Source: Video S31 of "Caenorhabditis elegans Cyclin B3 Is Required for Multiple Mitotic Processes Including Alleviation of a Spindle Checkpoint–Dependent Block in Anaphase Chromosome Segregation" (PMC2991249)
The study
The authors deplete CYB-3, a B-type cyclin, by feeding worms bacteria that make double-stranded RNA, then film early embryos live to see how the cell cycle proceeds. They also combine this with changes in other genes, including parts of the motor protein dynein.

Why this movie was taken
It shows a one-cell embryo from an OD57 mother fed cyb-3 RNAi bacteria diluted 20-fold with bacteria including dylt-1 RNAi. DYLT-1 is a dynein light chain that earlier work reported to restrain the dynein heavy chain. Companion movies show dilute cyb-3 RNAi alone and dylt-1 RNAi. Red is mCherry::histone H2B (chromosomes); green is GFP::alpha-tubulin (microtubules). There is a single two-colour panel from a spinning disk confocal. The methods give one image every 30 s and z-sections of 1 µm; playback is 2.5 frames per second. No clock or scale bar is visible in the two frames seen.

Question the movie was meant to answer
How do the chromosomes and microtubules behave, and with what timing, during the first mitosis when both proteins are targeted together?

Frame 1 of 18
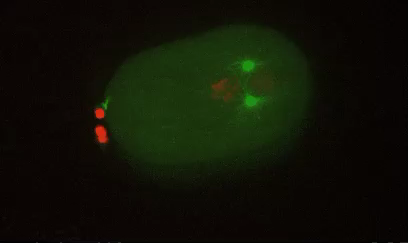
This is a one-cell C. elegans embryo in prophase of its first mitosis, with the egg and sperm pronuclei meeting in the posterior half. The polar bodies, bright with histone H2B, mark the anterior end, so the pronucleus on that side is probably the maternal one. Its chromatin is clumped, consistent with condensation under way, whereas the sperm-side pronucleus is fainter and more diffuse, either less condensed or partly out of focus. Between them sit two tubulin-rich centrosomes, already separated and lying across the long axis, with short asters.

Normally dynein walking on astral microtubules draws the pronuclei together, then helps centre the complex and rotate it onto the long axis. After nuclear envelope breakdown the centrosomes organise a spindle, chromosomes align, and the anaphase-promoting complex triggers sister separation. B-type cyclins activate CDK1 to drive mitotic entry, and their destruction permits exit.

Here CYB-3 is targeted by diluted RNAi, so some probably remains, alongside DYLT-1, a reported restraint on dynein. The test is whether relieving that restraint alters how a CYB-3-poor embryo progresses, especially its alignment and anaphase timing. Pronuclear meeting and centrosome separation show that enough dynein function exists for these early steps, but this frame cannot reveal their timing.

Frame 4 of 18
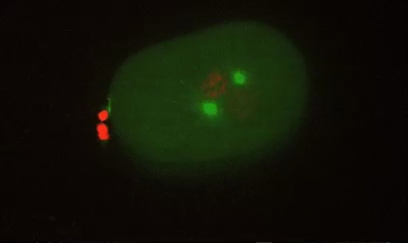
The embryo is centring its nucleus-centrosome complex and rotating it onto the long axis while prophase continues. Over about 90 s, by the stated 30 s interval, the centrosome pair swings roughly 45°, one centrosome leading anteriorly, and its midpoint moves several micrometres toward mid-cell. Both pronuclei turn with it and stay on opposite sides of the centrosome pair, so the assembly moves as a unit. In normal embryos this depends on dynein pulling on astral microtubules, so this movement argues that substantial dynein function remains under the double RNAi. It cannot show whether loss of DYLT-1 boosted that function.

The maternal chromatin resolves from clumps into finer, thread-like chromosomes, consistent with ongoing condensation and enough CDK activity to sustain it. The sperm chromatin stays faint and diffuse, so its condensation may lag, although focus could contribute. The pronuclei remain separate and no spindle microtubules cross the chromatin, so envelope breakdown is not yet evident.

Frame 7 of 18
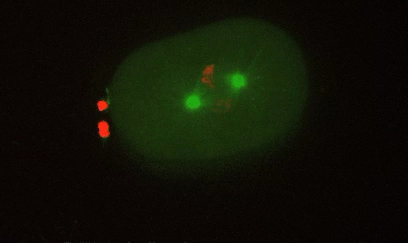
The embryo finishes most of its rotation and passes from prophase into prometaphase. The centrosome pair turns about 20° more over the first minute, bringing it close to the long axis, then stalls. The anterior centrosome does nearly all the moving while the posterior one stays almost still, so their spacing widens modestly. Both asters become brighter and fuller, as expected when maturing centrosomes nucleate more microtubules.

The maternal chromosomes shorten from a loose tangle into thick, separate bodies, then gather into a tight cluster. At about 60 s the smooth histone haze that had filled the sperm pronucleus falls away, as free histone does when nuclear envelopes become leaky; its chromatin then resolves into clumps, so it does condense, although apparently later or less fully in focus. Tubulin fibres also reach from the anterior centrosome toward the maternal chromosomes. Nuclear envelope breakdown has therefore probably begun about midway through this interval and kinetochore capture may be starting, although no envelope marker is present.

The two parental sets still lie on opposite sides of the centrosome axis, with no shared plate. That is normal this early; whether they congress promptly is the real test of CYB-3 and DYLT-1 loss.

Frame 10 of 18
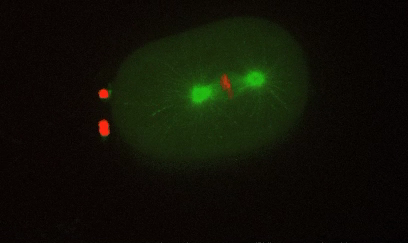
The embryo builds a bipolar spindle and brings both parental chromosome sets onto one metaphase plate, answering the congression question: alignment is prompt. Within about 30 s the two sets leave opposite sides of the centrosome axis and form a ragged band between the poles. By 60 s they form a narrow plate roughly perpendicular to the spindle, and at 90 s it is shorter and more compact. Tubulin now fills the space between the centrosomes and chromosomes, supporting the earlier inference of envelope breakdown. Kinetochore capture and balanced pulling from both poles probably drive this. The dilute cyb-3 RNAi companion also forms a single plate, so the CYB-3 left by diluted RNAi probably suffices for alignment without help from DYLT-1 loss.

The asters also enlarge and send longer microtubules toward the cortex. The spindle shifts a few micrometres posteriorly and lengthens by about 12%, mostly in the last step. In normal embryos, cortical dynein produces such posterior displacement; whether DYLT-1 loss strengthens it here is unknown.

Sister chromatids have not visibly separated. This is not yet evidence of delay; how long the plate persists will be.

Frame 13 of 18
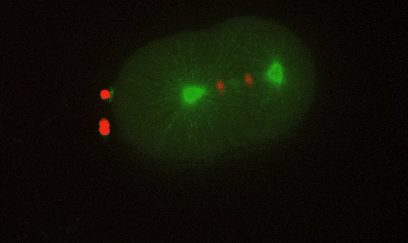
The embryo enters anaphase promptly: sister chromatids split into two parallel sets within 30 s, so the narrow plate lasted about a minute and shows no sign of arrest. The anaphase-promoting complex has presumably been activated, allowing separase to cleave cohesin. Earlier work attributes the anaphase block after strong CYB-3 depletion to failed dynein-dependent removal of checkpoint proteins from kinetochores (PMC3411242). In the dilute cyb-3 RNAi companion, a single plate persists for five frames, against two here, three in the control and two in dylt-1 RNAi alone. That pattern fits DYLT-1 loss releasing enough dynein to hasten anaphase, though each movie is one embryo and knockdown may differ. The sets move steadily apart without visible bridges or laggards.

Spindle elongation (anaphase B) drives most of the separation, as is usual in this embryo: centrosome spacing grows by nearly 60%, while each set stays roughly the same distance from its pole. The posterior centrosome moves first and farthest, rocking sideways, then broadens, consistent with strong cortical dynein pulling. Tubulin between the sets marks a central spindle, fading by the end. The cortex now indents shallowly on one side, suggesting that the cleavage furrow is starting.

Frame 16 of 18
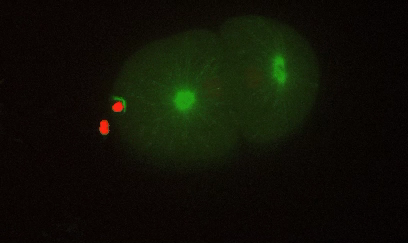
The embryo is leaving mitosis through telophase and beginning to divide into a larger anterior and smaller posterior cell. Within about 30 s the single indentation deepens and a second appears opposite, confirming the suspected furrow; both are deeper by 60 s and then change little. With no membrane marker, complete closure cannot be judged.

The chromosome sets swell from compact bars into rounded, much fainter patches, as expected when CDK1 activity falls, chromatin decondenses and nuclei re-form; focus may add to the fading. No histone bridge appears across the furrow.

Spindle elongation slows, with centrosomes only about 15% farther apart. The posterior centrosome flattens crosswise into an elongated shape with a dimmer core, while the anterior one rounds up. In normal embryos, cortical dynein pulls harder on the posterior centrosome, spreading its material and helping separate its centrioles. The control embryo likewise spreads its posterior centrosome while the anterior one stays round, and its poles also end just under half an embryo length apart, so neither feature gives evidence of excess pulling after DYLT-1 loss.

One polar body moves against the anterior cell, bordered by a tubulin arc, probably pushed or drawn in as the cell changes shape.

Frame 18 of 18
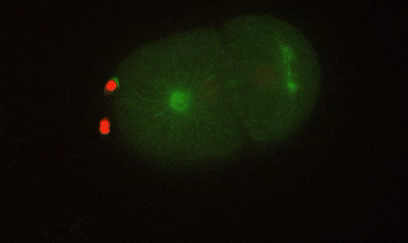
The embryo completes its exit from mitosis as the posterior cell's centrosome material pulls apart. Over about a minute, the flattened mass resolves into two tubulin foci joined by a thin strand, their spacing roughly doubling, mostly in the last 30 s. In normal embryos, PP2A weakens the pericentriolar material at mitotic exit while cortical dynein pulls it apart (PMC5829501), and that probably happens here. The foci may hold the centrioles that will form the next two poles or may be fragments of pericentriolar material; no centriole marker decides. The anterior centrosome remains single, dimming and hollowing into a ring as its aster thins, consistent with slower disassembly under weaker pulling.

The re-forming nuclei stay faint, and the posterior one follows its centrosome away from the furrow. A short tubulin streak appears between them, probably the midbody remnant of the central spindle. The indentations barely deepen, so complete closure remains unproven.

The polar body slides along the anterior surface, which argues against its being drawn in.

Overall, this doubly targeted embryo aligns and separates its chromosomes without arrest. The dilute cyb-3 RNAi companion also does so, but only after a much longer metaphase, so DYLT-1 loss seems to relieve a delay rather than rescue an absolute block; single embryos make this suggestive.

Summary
Microtubules from two centrosomes unite, align and separate the parental chromosomes, while CDK1 activity and its loss normally time entry and exit. At the stated 30 s interval, counting frame 1 as 0 s, the embryo starts in prophase with its pronuclei meeting. By 180 s, the nucleus-centrosome complex has moved toward mid-cell and turned close to the long axis, probably pulled by dynein. The chromosomes have condensed, and free histone leaves the sperm pronucleus near 150 s, so nuclear envelope breakdown has probably begun by then. Both parental sets enter a band by 210 s and a narrow plate by 240 s, compacting by 270 s. Sister chromatids have separated by about 300 s. The spindle elongates mainly by pole separation, with the posterior centrosome moving and rocking most. A furrow starts near 360 s and is two-sided by about 390 s; chromatin then fades and spreads into re-forming nuclei. By 510 s, posterior centrosome material has resolved into two foci. Complete closure between the cells is not shown.

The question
The movie describes this embryo clearly: chromosomes condense (frames 1–7), align on a bipolar spindle (8–10), separate without visible bridges or laggards (11–13) and re-form nuclei (16–18). Probable envelope breakdown to anaphase takes about two and a half minutes. Published wild-type timing averages 132 s, with a range of 110–190 s (PMC3411242), and the control companion takes about three minutes by the same histone-loss landmark, so there is no arrest or clear delay. The companions help say why. With dilute cyb-3 RNAi alone, the single plate persists for five frames, against two here, two with dylt-1 RNAi alone and three in the control. Depleting DYLT-1 together with CYB-3 therefore appears to remove the metaphase delay, fitting the idea that CYB-3 promotes dynein-dependent checkpoint silencing (PMC3411242) and that DYLT-1 restrains dynein. This is one embryo per condition, and neither dynein nor checkpoint proteins are visible. Unequal CYB-3 knockdown, including weakening by mixing RNAi bacteria, could also explain it; more embryos and measured knockdown would decide.

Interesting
1. Sperm chromatin looks smoother and less resolved than maternal chromatin until about frame 7, yet both sets reach one plate. The control embryo shows a similar lag, so this is probably normal rather than an RNAi effect. Confidence is moderate. Full z-stacks measuring histone compaction in control and depleted embryos would test it.

2. The posterior centrosome flattens and resolves into two foci (frames 16–18), while the anterior one stays single and becomes a ring. It is clearly flattened about 150 s after sister separation is first seen, once chromatin has faded. In the dilute cyb-3 RNAi companion, it thins into a line only about 60 s after sister separation, while chromosomes are still compact, although the time from chromosome gathering is similar. Low CYB-3 may delay sister separation without equally delaying centrosome disassembly, and DYLT-1 loss may restore their order. Confidence is high for the asymmetry and low to moderate for the uncoupling. Timing both events in many embryos with a pericentriolar marker, and reducing GPR-1/2 to weaken pulling, would test it.

3. One polar body creeps away from the other along the anterior surface early on (frames 1–9), then presses against the anterior cell and slides along it (frames 16–18), bordered by tubulin. It may be the second polar body, carried by cortical flow or cell-shape change. Confidence is low. A membrane marker with cortical myosin imaging could distinguish these.

